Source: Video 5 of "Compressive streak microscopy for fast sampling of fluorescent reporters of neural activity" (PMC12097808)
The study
The authors build a one-photon microscope in which a digital micromirror device lights only chosen neurons and a galvo mirror sweeps their light across the camera during each exposure, so that each neuron is drawn as a short streak. Brightness along a streak encodes time within that frame. They test it on simulated data, fluorescent beads and living larval zebrafish.

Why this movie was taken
It is the raw streak movie from a repeat of the zebrafish experiment at a faster camera rate (40 Hz instead of 20 Hz, data compression ratio 10). The fish is a 6-day-old Casper larva, elavl3:h2b-GCaMP6s (nuclear calcium sensor in neurons, brighter when calcium rises), paralysed and embedded in agarose. Targeted neurons are in the dorsal habenula. No stimulus is mentioned. Single greyscale panel; field about 217 x 289 µm if it is the full field given in the paper. The original recording lasted 1 min; this file has 173 frames, and how they map onto real time is not stated.

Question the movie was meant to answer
Can calcium signals of individual neurons be followed in streak images at this camera rate, and how do streak brightness and image noise behave over time?

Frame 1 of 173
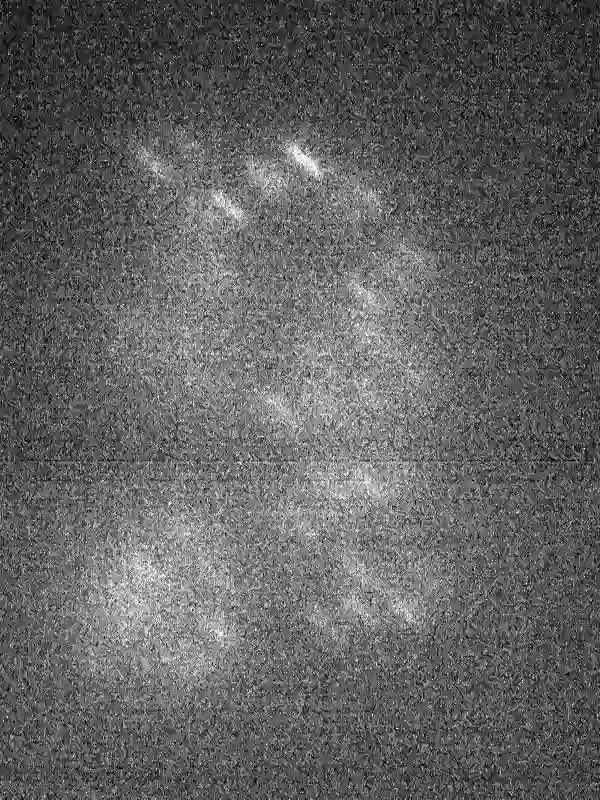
The targeted cells are neurons of the dorsal habenula, a paired relay in the dorsal forebrain. In zebrafish it is known to receive olfactory and visual signals, unequally on the left and right (PMC3969106), and to send axons to the interpeduncular nucleus in the midbrain. Habenular neurons also fire in resting larvae without a stimulus (PMC9450562), so ongoing activity is expected in this paralysed larva. It need not be purely spontaneous: the blue light that excites GCaMP can itself activate the left dorsal habenula (PMC5670518). When a neuron fires, calcium enters through voltage-gated channels and spreads into the nucleus, where histone-tethered GCaMP6s binds it and brightens. Nuclear sensors rise and decay over seconds, so they report summed bursts rather than single spikes. At 40 Hz one streak spans at most 25 ms, so a neuron's calcium should hardly change along it; the experiment tests whether changes between frames can be followed above the noise.

Now, one neuron at the edge of the larger group gives a strong streak, a neighbour about half as much, and several others are faint but separable. Resting calcium, recent firing or unequal sensor expression could each explain this spread, and one frame cannot separate them. A second group gives mostly diffuse glow, probably from crowded or out-of-focus nuclei whose light overlaps, with one faint streak at its edge.

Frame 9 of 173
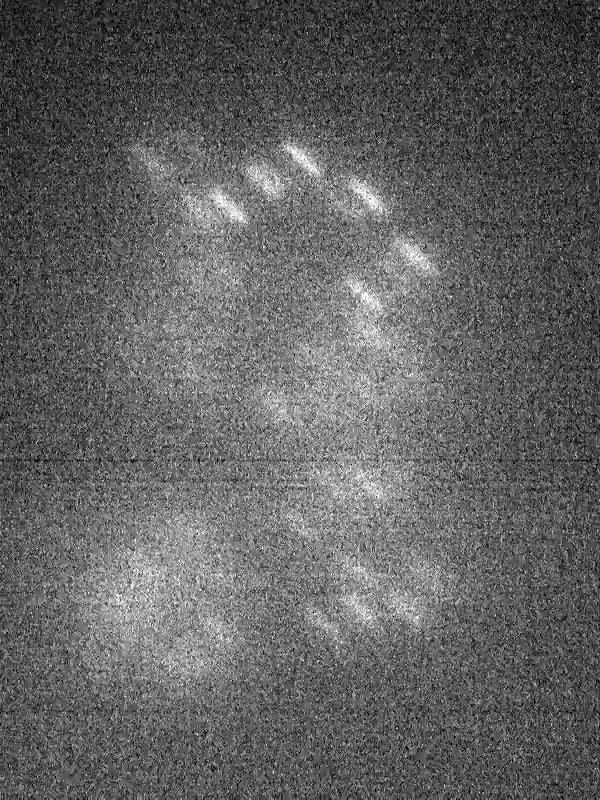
Habenular neurons are becoming active one after another, as expected of ongoing firing or staggered input. A neuron on the outer edge of the larger group brightens between frames 2 and 4, and an inner neighbour follows by frame 5. The second-brightest cell of frame 1 dims, then recovers from frame 6, and another edge neuron switches on between frames 8 and 9. Other cells gain more gently: the one between the two initially brightest neurons climbs over the whole interval, and two members of the small cluster beside the hazy group strengthen from about frame 5. The first bright neuron stays lit throughout. Because onsets are separate and the streaks do not move, a change in illumination or whole-tissue movement is unlikely. For the recruited cells, low calcium rather than missing sensor explains their faint start.

The fastest neurons gain most of their signal within one to three frames but stay bright for several, fitting a burst that loads the nucleus with calcium, followed by slow clearance and slow GCaMP6s unbinding. Such abrupt rises would be surprising for this nuclear sensor at 25 ms steps, so the file probably skips frames. Whether these neurons share an input or excite one another cannot be told here.

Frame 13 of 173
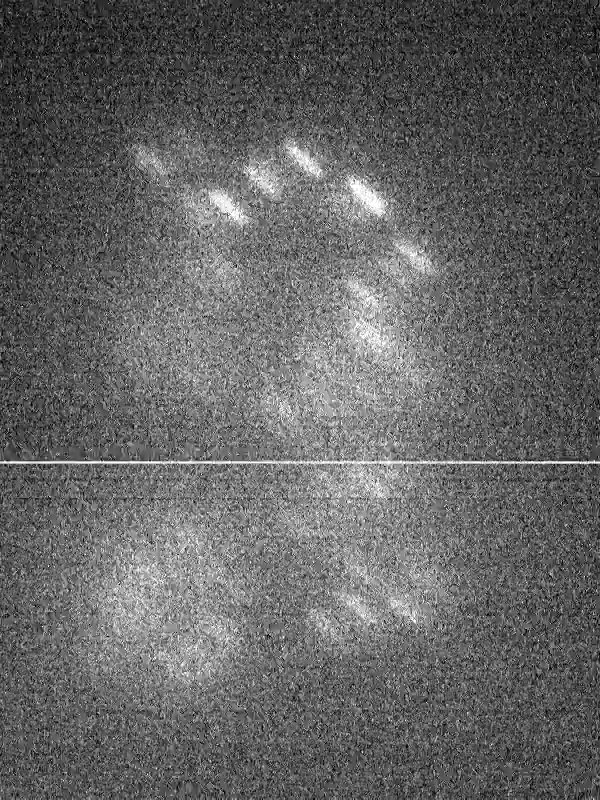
Activity is shifting among neighbouring habenular neurons: some load more calcium while others clear it. The outer-edge neuron that switched on at frame 9 keeps climbing, levels off at frames 12 to 13 and becomes the strongest signal in the group, which suggests continued firing adding calcium faster than the nucleus clears it. The neuron at the other end of the arc also strengthens, more modestly. The outer-edge cell recruited first has meanwhile begun to fade, so its burst has probably ended.

Two adjacent inner neurons change in opposite directions. One fades gradually from frame 9, as expected if calcium is being removed, while its neighbour emerges from the surrounding glow by frames 11 to 12 and stays lit. Their streaks keep their positions, so drift or a common illumination change is unlikely. The opposite changes could reflect separate inputs, or inhibition between them, but two cells over a few frames cannot distinguish these.

The sharp line spanning the whole field in frame 13 is a readout fault, not neural activity.

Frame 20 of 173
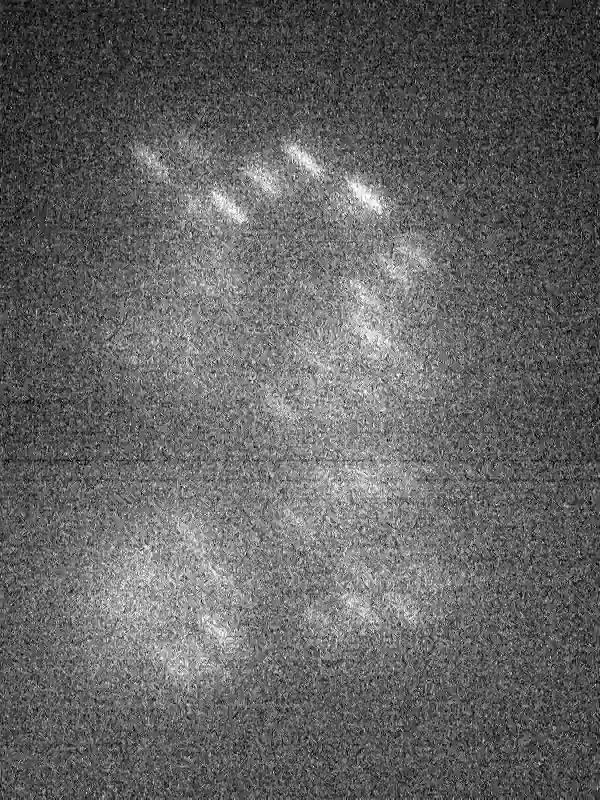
A neuron at the edge of the second, hazy group has loaded its nucleus with calcium again. Faintly visible in the first frames, it is barely separable from the surrounding glow by frame 15, stands out by frame 17 and remains visible through frame 20. The nearby haze hardly brightens with it, so this is probably one cell's burst rather than a rise in general illumination. Out-of-focus light may make up much of this group's glow, but at least one nucleus here is resolvable when its calcium is high. A fainter second streak in this group at frame 20 needs later frames to confirm it.

In the larger group, the outer-edge neuron recruited first has been fading since about frame 9 and drops to less than half its peak by frames 17 to 18, as expected when firing stops and calcium is slowly cleared. Just inside it, another neuron becomes separable over frames 13 to 15. The brightest arc neurons remain lit, through continued firing, slow clearance or high baseline fluorescence. Their persistence while that neighbour fades argues against bleaching or focus loss shared by the whole group.

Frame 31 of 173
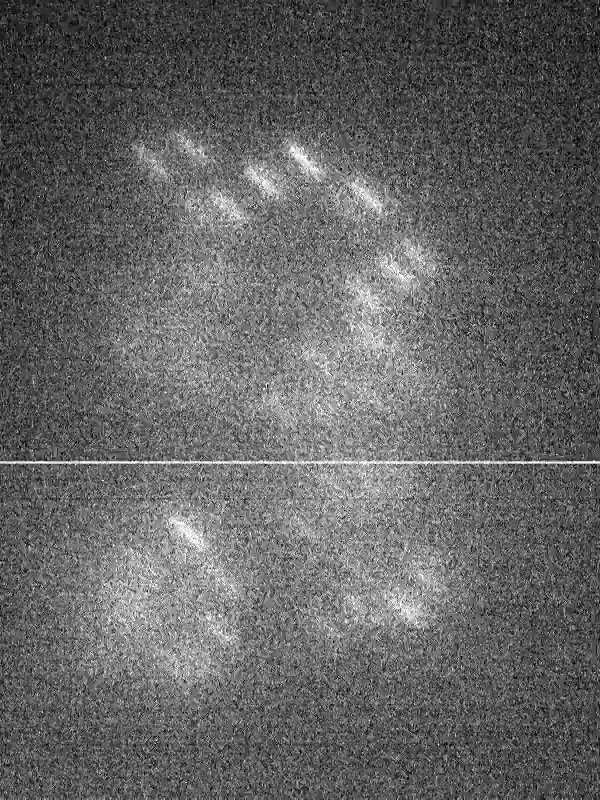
Activity in the hazy group passes along its edge from one habenular neuron to the next. The faint streak of frame 20 belongs to a real neuron, which strengthens over frames 21 to 25 and then begins to fade. The neuron at the edge facing the large group climbs steadily from about frame 22 and is the group's clearest cell by frame 31. The neuron that lit up by frame 17 weakens only modestly. A climb spread over about ten frames, much slower than the earliest onsets, suggests sustained firing that adds calcium gradually.

In the small cluster beside this group, two adjacent neurons swap rank: one fades while its neighbour overtakes it by frame 29. In the large arc, the outer-edge neuron that peaked around frame 13 has been declining ever since, while the inner cell of a pair beside it strengthens and, by frames 29 to 31, a cell near the arc's other end emerges. The cell next to the arc's persistently brightest neuron also starts to gain. These opposite trends in fixed positions argue against shared bleaching or focus drift. Separate inputs or local inhibition could both produce them.

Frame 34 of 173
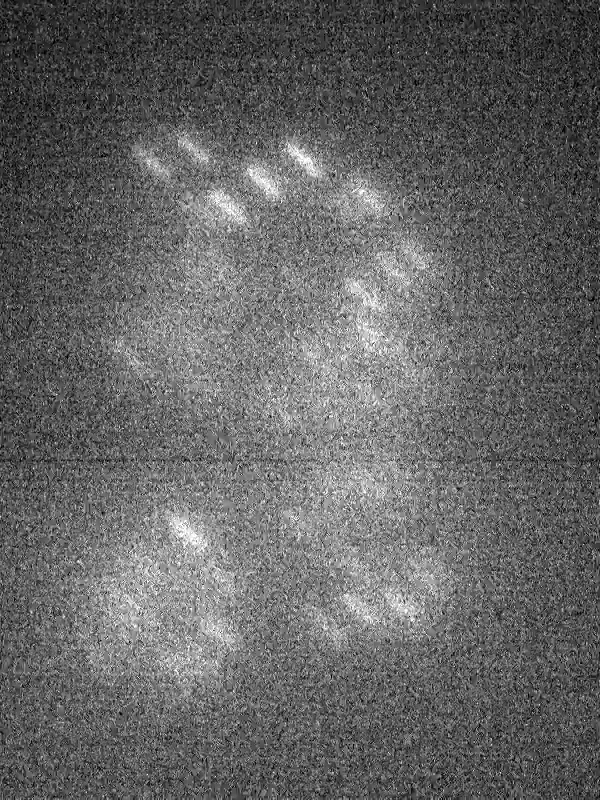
Calcium load keeps moving between neurons of the large arc. The neuron beside the arc's persistently brightest cell continues a climb that began about frame 27 and peaks around frame 33 as one of the group's strongest signals. The inner-side neuron next to it strengthens too, and so does the far-end cell that emerged by frame 31. Rises over several frames fit continued firing that adds calcium faster than the nucleus clears it. Farther along the arc, the declining neuron and the adjacent pair lose brightness, as expected if firing has slowed. The declining neuron's streak gives way to a diffuse patch, probably because out-of-focus light remains while its own nuclear signal falls.

In the small cluster beside the hazy group, a weak neuron rises to match its slightly dimmed neighbour, so the two are probably driven separately. The hazy group's leading cell stays lit. A faint streak at the large group's far flank appears only in frame 34 and needs confirmation.

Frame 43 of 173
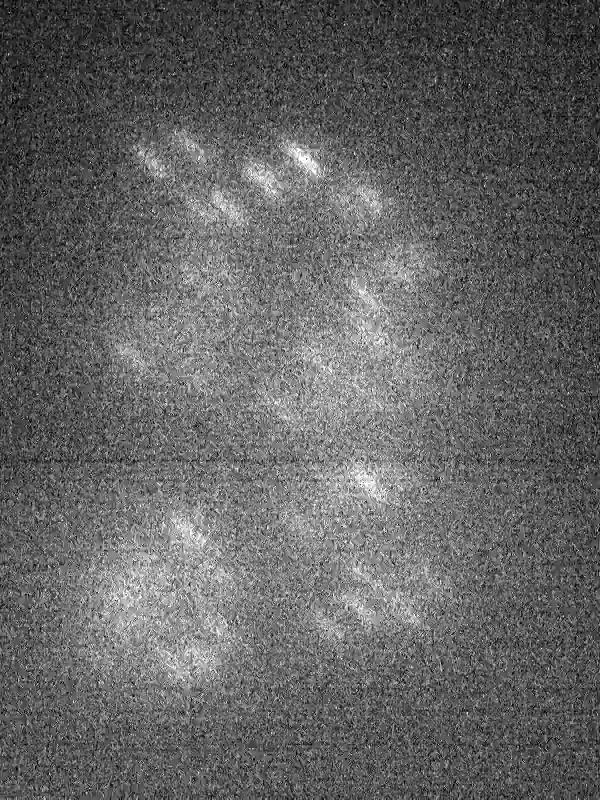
A habenular neuron between the large arc and the small cluster has just loaded its nucleus with calcium. Moderately lit in the first frames and then fading, its site shows only haze by frames 32 to 42, then a bright streak at frame 43, while most neighbours hold steady or dim, so a renewed burst in this one cell is more likely than a lighting change. A step this abrupt again suggests that real time has been skipped between frames.

The faint neuron on the large group's far flank, left unconfirmed at frame 34, is real: its streak stays in place and strengthens gradually through frame 43.

Elsewhere calcium is falling. The arc's inner neuron, bright through frame 38, fades from frame 39, its neighbour beside the brightest cell declines as well, and the hazy group's leading cell dims gradually, consistent with slowed firing and calcium clearance. At that group's lower edge, a neuron becomes resolvable around frames 37 to 40, then blurs into the glow. The arc's brightest neuron stays lit throughout, which argues against shared bleaching or focus loss.

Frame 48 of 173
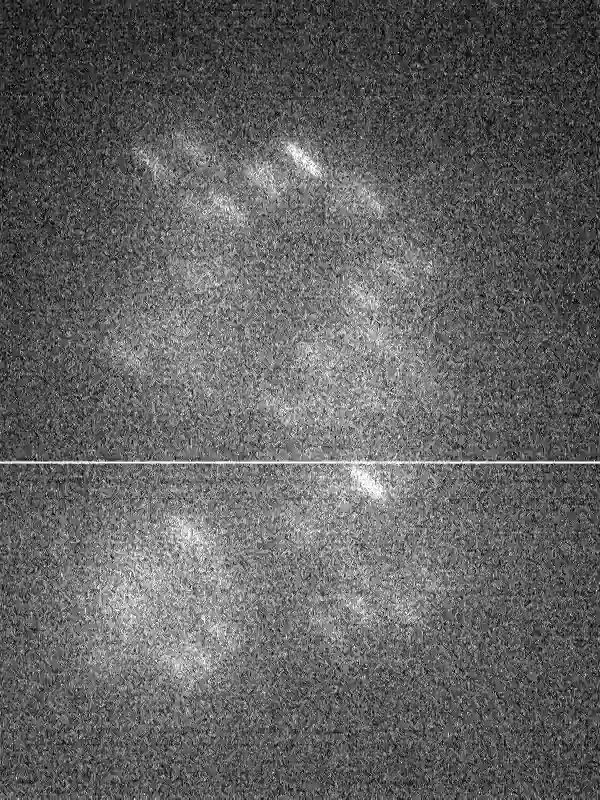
The neuron between the large arc and the small cluster keeps loading calcium after its abrupt onset at frame 43. Its streak gains roughly another 40% and by frames 46 to 48 is among the field's brightest, second only to the arc's brightest neuron. This further rise and persistence confirm a real calcium event. Continued firing probably sustains it, although slow nuclear clearance and slow GCaMP6s unbinding could also hold the signal up without new spikes.

No comparable new onset appears elsewhere. In the small cluster, several neurons separable through frame 46 weaken toward the local haze by frame 48, and the two outer neurons at one end of the arc also dim, as expected if their firing has slowed. Because the two brightest neurons do not dim with them, bleaching or focus loss shared by the whole field is unlikely. The far-flank neuron only fluctuates, too little to separate activity from noise.

The line in frame 48 is the same readout fault as in frame 13.

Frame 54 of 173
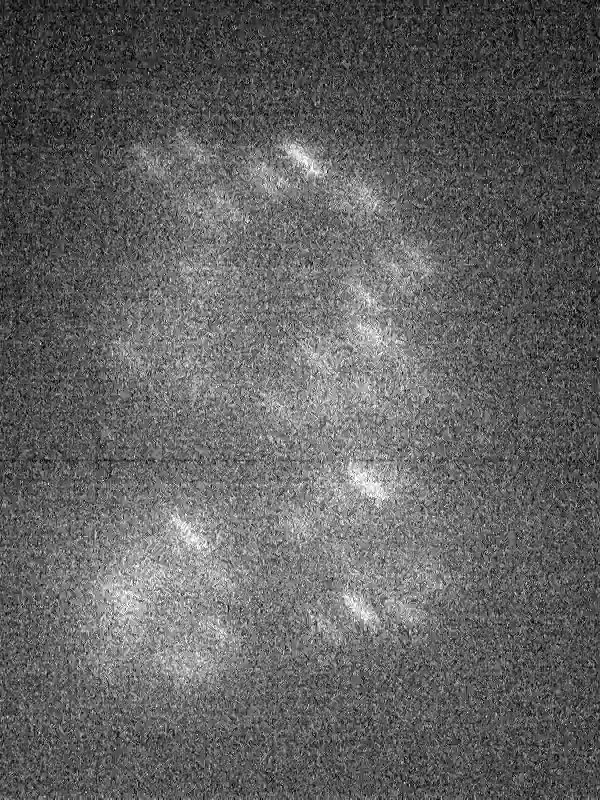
A neuron in the small cluster has started a new calcium event. After sitting near the level of the local haze since frame 48, its nucleus brightens clearly at frame 53 and gains further by frame 54, becoming the cluster's strongest signal. Its immediate neighbours stay weak, so a burst in this one cell fits better than a change in lighting or focus. The cluster's earlier dimming was therefore a lull in activity, not a lasting loss of signal.

In the large arc, a neuron on the flank nearer the small cluster emerges from haze at frame 54, but one frame is not enough to confirm it. An inner neuron at the arc's other end fades over the interval, consistent with slowed firing and calcium clearance. The hazy group's leading cell, declining at frame 43, is distinct again, probably because it has resumed firing.

The neuron between the groups remains bright ten or more frames after its onset, which favours continued firing, though slow clearance cannot be excluded while the real frame interval is unknown.

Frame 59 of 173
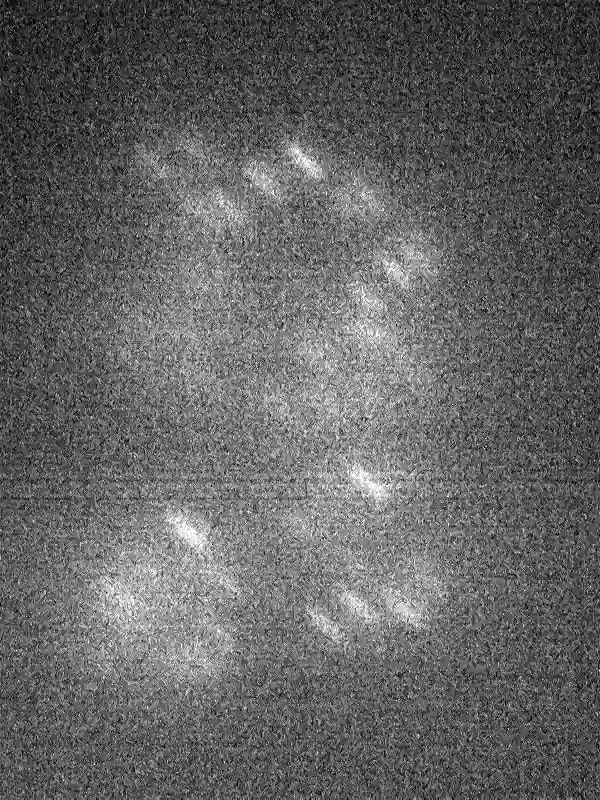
Calcium activity in the small cluster has spread from one neuron to its neighbours. The cell that led at frame 54 dims gradually, while the neurons on either side strengthen from about frame 56, and by frames 58 to 59 all three have similar signals. The leader probably fires less as its neighbours burst. Staggered shared input or excitation between them could produce this order, but a single sequence cannot show a connection.

In the large arc, a neuron beside the persistently brightest one emerges by frames 58 to 59, and another separates from haze farther along the outer edge at the same time. Nearer the small cluster, a neuron distinct through frame 57 blurs into the local glow, as expected when firing slows and nuclear calcium clears. The hazy group's leading cell brightens, supporting resumed firing.

The neuron between the groups stays lit; its slight dimming at frame 59 coincides with readout lines across it, so it need not mean falling calcium.

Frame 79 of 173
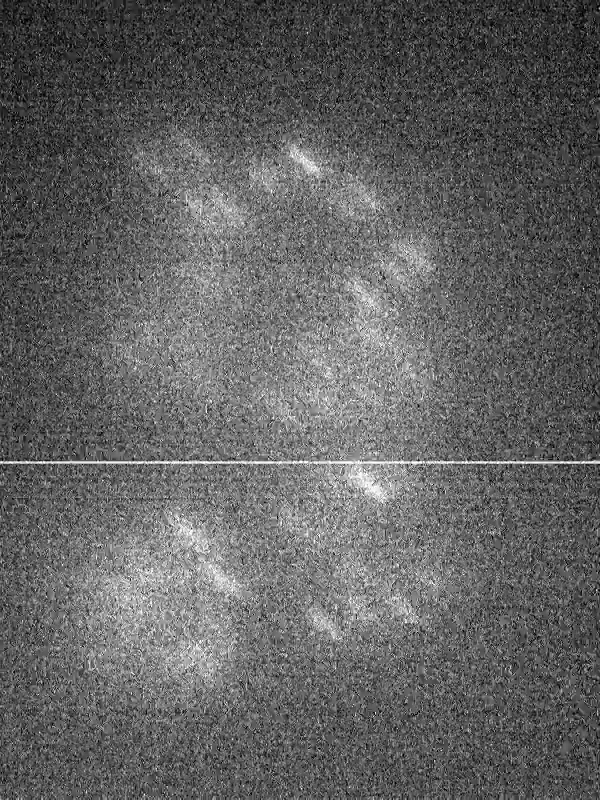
Calcium activity in the hazy group has recruited a second neuron. The cell next to the leading one, only faint through frame 62, loads its nucleus by frame 66 and stays lit through frame 79. The leader holds until about frame 69, then dims, so for a while both are active together. Shared input reaching them at different times, or excitation between them, could explain this, but so could chance.

The large arc shows a similar handover. The neuron beside the persistently brightest one and the outer-edge pair member lit by frame 59 both fade from the mid-60s. An inner-side cell then climbs from about frame 64 to a peak near frame 70, and its outer-edge neighbour follows by frames 71 to 72, before both weaken. The same two cells brightened close together at frames 3 to 5, in the reverse order, so neither is a fixed trigger of the other.

In the small cluster, the middle neuron, which led at frame 54, fades nearly to the haze by frame 79, mostly over the last frames, while one flanking neuron remains distinct.

The neuron between the groups brightens again by frames 69 to 72, supporting readout noise or a brief fluctuation, not the end of its activity, at frame 59.

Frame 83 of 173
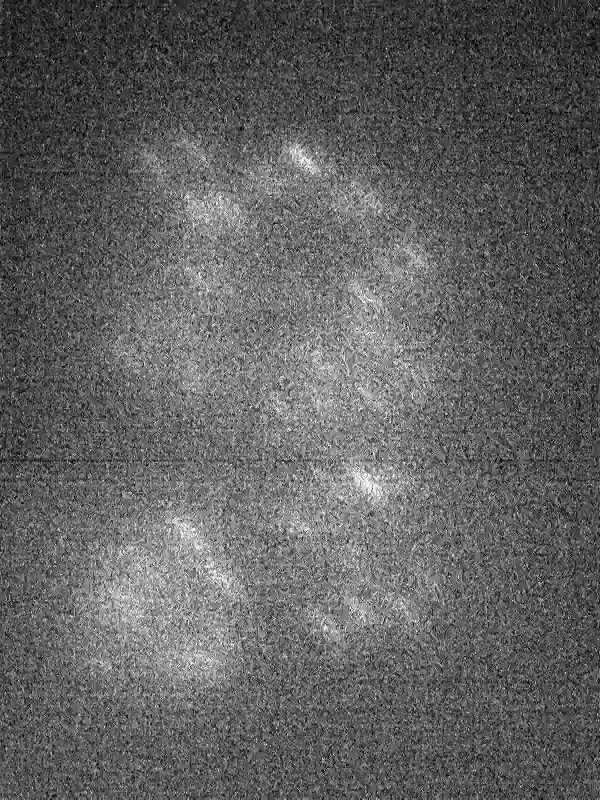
Several active habenular neurons are slowly clearing calcium, with no clear new onset. In the small cluster, the two flanking neurons lose about a quarter of their signal from frame 80, while the middle one, nearly lost at frame 79, only wavers close to the noise, so the three end up similar and weak. Any new burst in the middle cell is too small to separate from fluctuation. In the arc, the inner-side cell and its outer-edge neighbour that were active around frame 70 also keep fading.

The hazy group's two edge neurons stay lit together, the second one beginning to weaken, so their overlap has lasted well beyond their staggered onsets. That suits continued firing in both, though slow nuclear clearance could contribute. The neuron between the groups persists but is slightly weaker, whereas the arc's brightest cell is almost unchanged, which argues against a shared loss of light or focus. A faint streak on the arc's inner far side at frame 83 needs confirmation.

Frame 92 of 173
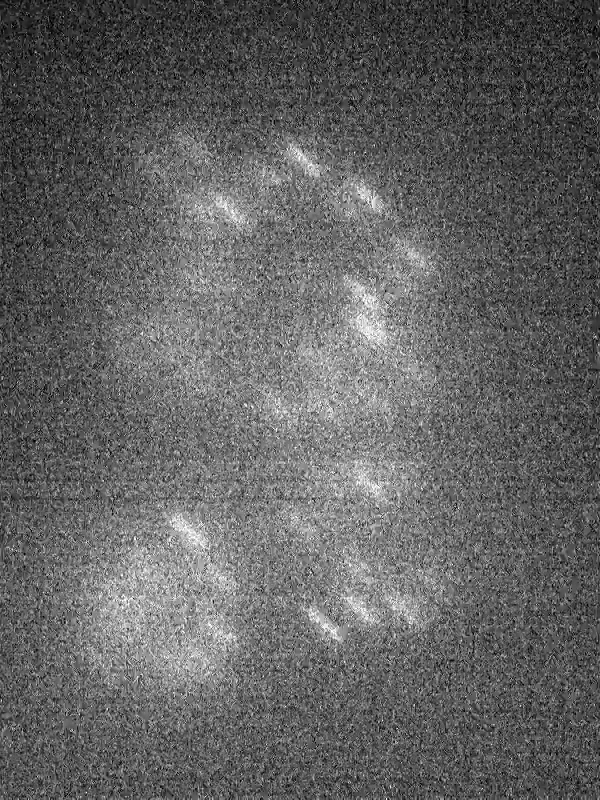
Habenular activity has become more widespread, with one early onset followed by several that nearly coincide. On the arc's inner side, a neuron touching an already lit one loads calcium by frame 85 and strengthens through frame 92, consistent with continued firing. By frame 89 another neuron separates from the glow at the opposite end of the arc.

At frame 92, two outer-arc neurons and the small cluster's cell nearest the hazy group brighten together, and the latter's neighbours become clearer. Such separated cells could share an input or a network-wide burst. A brief gain in focus could also sharpen several streaks, but the neuron between the groups has weakened since frame 83, arguing against a uniform change. Later frames must show whether this activity lasts.

In the hazy group, the two edge neurons that were active together now diverge: one strengthens by frame 89 while the other fades, probably as its firing slows and its nucleus clears calcium. A faint streak near this group's lower edge at frame 92 is unconfirmed.

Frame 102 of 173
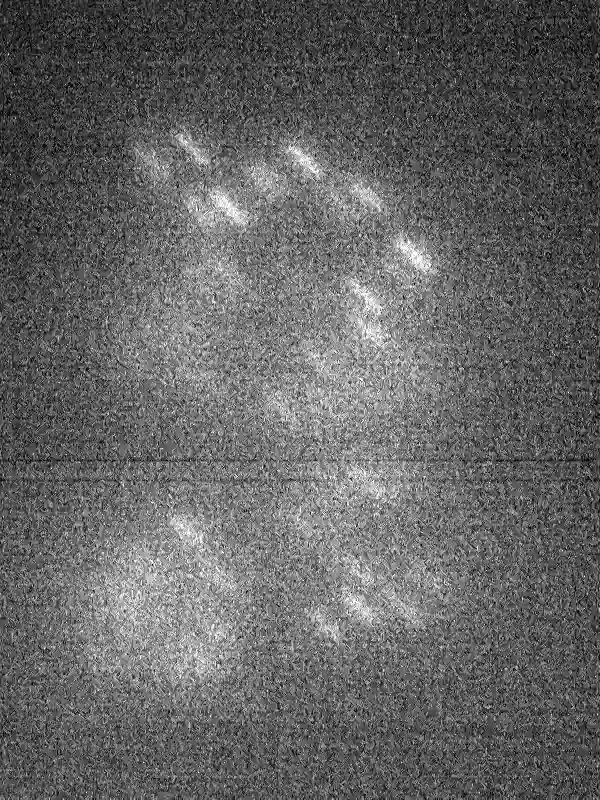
The near-coincident activity of frame 92 gives way to a wave of recruitment along the large arc. An outer-arc neuron that was only moderately lit through frame 94 climbs over frames 95 to 97 to the strongest signal in the field, and stays bright through frame 102, slightly past its peak. A new burst loading calcium onto an existing level fits. Its neighbour along the outer edge peaks at frame 97 and then declines. Next, at the arc's far end, three neighbouring cells load calcium together: an outer one goes from near the haze at frame 99 to one of the field's brightest by frame 102, the inner neuron beside it roughly doubles from frame 96, and the cell next to the arc's persistently brightest neuron brightens modestly. Input shared by neighbours or excitation between them could produce this local recruitment. In the touching inner pair, the cell nearer the small cluster loses its lead, probably as its firing slows and calcium clears.

In the small cluster, the cell nearest the hazy group weakens after frame 92 while the middle one leads by frames 94 to 95, then also dims, so the cells lit at frame 92 do not stay in step.

The hazy group's lower-edge streak was real, visible through frame 95, then lost in the haze. Its leading cell and the neuron between the groups also fade, consistent with slowed firing.

